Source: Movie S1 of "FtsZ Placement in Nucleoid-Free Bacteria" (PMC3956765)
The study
The authors use Escherichia coli maxicells, cells whose chromosome has been degraded after UV irradiation but which still express genes from plasmids, to study what positions the division protein FtsZ when there is no nucleoid and so no nucleoid occlusion (NO). The other known placement system is Min, whose inhibitor MinC acts on FtsZ.

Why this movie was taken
It is part of the comparison of FtsZ variants in maxicells. It shows a CSR603 maxicell carrying a plasmid for YFP-FtsZ*, FtsZ tagged with YFP at its N-terminus and lacking its last 17 residues, the C-terminal domain that binds MinC and the membrane anchors FtsA and ZipA. In the maxicell experiments, expression was induced with 1 mM IPTG for 16 h. The single grey channel is YFP fluorescence (brighter means more YFP-FtsZ*); there is no DNA or membrane marker. Time-lapse of 35 frames, 2.5 s exposure per image; the interval between frames is not stated, and no clock or scale bar is visible in the two frames checked.

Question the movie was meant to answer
Where is YFP-FtsZ* in a cell without a nucleoid, and does its distribution change over time?

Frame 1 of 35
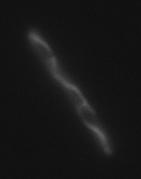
FtsZ is the bacterial tubulin relative that, with GTP, assembles into protofilaments. In a normal *E. coli* cell its C-terminal tail ties them to the membrane through FtsA and ZipA, and they gather into a Z ring at midcell. Nucleoid occlusion discourages assembly over the chromosome, while Min discourages it near the poles. This maxicell has lost its chromosome, and YFP-FtsZ* has lost the tail that binds those anchors and MinC, but it keeps the polymerising GTPase domain. The movie therefore asks where FtsZ goes, and whether it moves, when nucleoid occlusion is absent and its links to Min and the membrane are weakened.

At the start, much of the YFP-FtsZ* is gathered into long, winding strands spanning most of this elongated cell, with a fainter haze around them that is probably unassembled or out-of-focus protein. No single midcell ring is visible. The strands swing from one side of the cell to the other, and toward one end they fork around a dimmer gap, as expected of a loose helix or bent bundles, though one projection cannot separate these. They are probably bundled polymers favoured by strong induction; residual native FtsZ could co-assemble and lend some anchoring. Without a membrane marker, attachment to the envelope remains unknown.

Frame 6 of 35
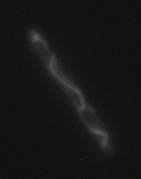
The YFP-FtsZ* polymers are mobile: they are reshaping within a cell whose overall extent barely changes, and they still form no midcell ring. The winding becomes more pronounced step by step. Near the fork, the main strand swings across the cell until it runs mainly into the opposite arm, and beyond the gap the smooth terminal strand bends into a sharp hook. At the other end, YFP-FtsZ* becomes concentrated in a compact polar spot while the strand leading from it dims, consistent with the bundle curling or shortening there, or with its end turning toward the viewer.

The bundles are probably sliding or bending, perhaps with subunit exchange driven by GTP hydrolysis, though brightness alone cannot show turnover or treadmilling. Focus drift could sharpen strands but would not move bends sideways. A rolling cell could turn a rigid helix, but the differing local changes favour real deformation. The missing tail is one of two sites through which *E. coli* MinC contacts FtsZ, the other being on the polymerising core (PMC3618327), so Min inhibition is probably weakened rather than abolished, and polymer near the pole is unsurprising.

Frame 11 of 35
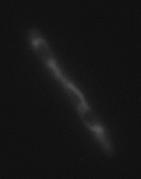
The main YFP-FtsZ* bundle is now relaxing, so the earlier increase in winding was not steady, one-way coiling. Its bend nearer the compact polar spot first sharpens, then opens as that end of the bundle swings across the cell, leaving a much straighter central strand. At the fork, the strand shifts back toward the opposite side, leaving a faint loop beside it. Toward the far pole, the hook loses its distinct outer arm, and the YFP-FtsZ* left near its bend draws inward, away from that pole, by about a twentieth of the cell length. At the first pole, the spot spreads into a short, curved structure while the faint tail that joined it to the main bundle fades into the haze, so the long array has begun to come apart there.

This mixture of straightening, withdrawal and local curling suggests flexible, weakly constrained bundles, probably bending or sliding with some subunit exchange. Rolling of a rigid helix explains these unequal changes less well, though tilting out of focus could contribute to the fading. General dimming may be bleaching, so it does not establish disassembly. YFP-FtsZ* still forms no midcell ring.

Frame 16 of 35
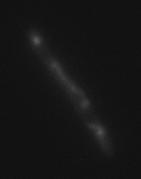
The YFP-FtsZ* network is now resolving into three more separate assemblies: a compact polar focus, a central bundle, and a cluster toward the opposite pole. The short curved structure at the first pole draws back into a round spot within two frames, so its earlier spreading was reversible. This spot ends brighter while the central bundle dims, which bleaching alone cannot explain; the polymer has probably coiled up there, though a turn into focus or toward the viewer could add to it.

The central bundle first bows more sharply near the fork, then straightens, and its end there becomes a blunt spot. The thin strand bridging the gap is visible at first, then drops out abruptly, leaving a short stub on the far cluster. The bridge may have broken or depolymerised as the bundle flexed, or swung out of focus. Still no midcell ring forms, so the polymers rearrange without settling at a division site.

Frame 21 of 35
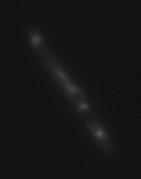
The YFP-FtsZ* polymers are condensing into shorter, more compact assemblies. The central bundle shortens from one side: its end nearer the first polar focus draws away from that pole, slowly at first and then faster over the last two frames, while its end near the former fork barely moves. Whole-bundle sliding therefore does not explain the change. Subunit loss at that end or local folding probably does, though tilting out of focus remains possible.

At the fork end, YFP-FtsZ* tightens into a short bar lying obliquely across the cell, as its link to the bundle dims. The bar may be a tight coil or partial arc, but it is off-centre and gives no evidence of a working Z ring. The far cluster loses its stub, briefly stretches along the cell, then rounds up into a focus. The bridge does not clearly return, which modestly favours real separation over a brief focus change. The first polar focus persists but finishes dimmer and more diffuse.

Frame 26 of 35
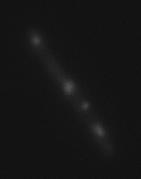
The central YFP-FtsZ* bundle completes its collapse, so the long winding strands have given way to four separate clumps. Its end nearer the first polar focus keeps drawing in while the opposite end moves much less. The shortened bundle then kinks, turns more steeply and rounds up in the last frame. The clump's peak ends about 40% brighter than the bundle's, although the cell as a whole dims slightly. The clump also holds nearly the same share of the cell's YFP signal as the longer bundle did, with little change in the haze, so folding or coiling explains the shortening better than net subunit loss. A turn toward the viewer could still add to the peak.

The oblique bar shrinks to a small focus within one frame, which weakens the idea of a stable partial ring, and its faint link to the bundle fades over the next few frames. The far focus instead stretches along the cell, so compaction is not uniform. Probably, lateral attraction between protofilaments gathers polymer that is poorly anchored to the membrane. The central clump now lies near the middle of the fluorescent cell, but its rounded shape gives no evidence of a Z ring.

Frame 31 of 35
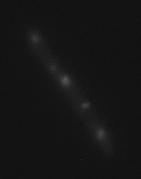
The YFP-FtsZ* clumps now move independently, as expected if most are not fixed to a division site. The central clump first lengthens, then shifts toward the first polar focus over about two frames while rounding up, and stalls there. It therefore leaves the middle of the fluorescent cell, supporting the view that its earlier position was not a Z ring site. The far focus drifts the other way, toward its pole, while the small focus between them barely moves and only turns more crosswise. These opposite motions rule out simple stage drift.

The small focus may be held at the envelope, perhaps through residual native FtsZ, whereas the others probably diffuse or relax after losing their links. A faint fifth focus appears beside the central clump, on the side of the first pole, and persists for three frames. It could be a shed fragment, new assembly from the haze, or polymer entering focus. The first polar focus shifts inward, returns, and dims, perhaps by loosening, tilting or bleaching.

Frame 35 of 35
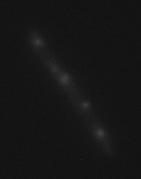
The YFP-FtsZ* system ends the movie as scattered clumps that no longer rearrange on a large scale, although the central clump appears to loosen. It had been the brightest assembly, but its peak drops by about 40% and it broadens over these frames, ending no brighter than the first polar focus, whose peak hardly changes. The small and far foci also keep nearly all their brightness, so uniform bleaching does not explain the change. The central clump and its faint neighbour together keep most of their share of the cell's signal, so uncoiling is likelier than large loss of polymer, though defocus would look similar. The neighbouring focus persists and the gap to the central clump narrows slightly, with a dim link between them by the end. They may be reconnecting, or blur may be joining them.

The first polar focus creeps inward again, while the small and far foci hardly move and become rounder, so the clumps still behave independently. Without nucleoid occlusion, and without the tail contacts to MinC, FtsA and ZipA, YFP-FtsZ* still polymerises and rearranges but never settles into a visible midcell ring here.

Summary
FtsZ polymerises with GTP, and its C-terminal tail normally ties the filaments to the membrane through FtsA and ZipA and gives MinC one of its contacts. YFP-FtsZ* keeps the polymerising domain but lacks that tail, and this maxicell has no nucleoid to exclude it. At frame 1, YFP-FtsZ* forms winding strands along most of the cell, as a loose helix or bent bundles. By frame 6 they bend further and a polar spot appears; by frame 11 that spot's link to the central bundle has faded and the bundle has straightened, so the winding is reversible. By frame 16 the strand linking the bundle to the far cluster has also faded. The central bundle then shortens, mainly from one side (frames 16–21), and rounds into a clump by frame 26, leaving four clumps. These shift independently through frame 31, when a faint fifth is present; by frame 35 they have moved little more, but the central clump is broader and about 40% dimmer. Probably, weakly anchored bundles flex, separate and fold up through lateral attraction. The frame interval is unstated, so no rates can be given.

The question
In this nucleoid-free cell, YFP-FtsZ* lies in strands along most of the length (frames 1–11), later in scattered clumps including near a pole (frames 21–35), always with a diffuse haze. Its distribution clearly changes, and no midcell ring is seen. The central clump at frame 26 sits near the middle but is round and has moved away by frame 35. The movie answers location and change clearly for this one cell. It answers only partly why. In other work, intact FtsZ still forms rings near the centre of *E. coli* cells without a chromosome (PMC4429545), so losing the nucleoid alone is an unlikely cause. Without intact FtsZ or a membrane marker here, the movie cannot separate weakened MinC binding, weakened anchoring and high expression. Neither binding need be wholly lost: MinC and ZipA each also contact the FtsZ core (PMC3618327, PMC8669495).

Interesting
1. The central bundle shortens mainly from one side (frames 16–26), yet keeps nearly the same share of the cell's signal, and its clump ends brighter than the bundle was. One end may be held while the rest folds. Asymmetric shortening is fairly sure, and folding is more likely than net subunit loss. Three-dimensional imaging could exclude tilting, and FRAP or a GTPase-defective mutant could test turnover.

2. The small focus barely moves (frames 26–35) while the central clump shifts away. Residual native FtsZ, or the remaining ZipA contact, may hold it at the envelope. The difference in motion is clear, but anchoring is a guess. Depleting native FtsZ, or imaging it in a second colour with a membrane dye, would test this.

3. Strands collapse into clumps during repeated 2.5 s exposures while the cell's total fluorescence falls by about 60%, probably mostly by bleaching. Collapse could be intrinsic or caused by light damage or falling GTP. The change is clear, its cause unknown. Cells imaged only at the start and end, varied light doses and GTP measurements would separate these.

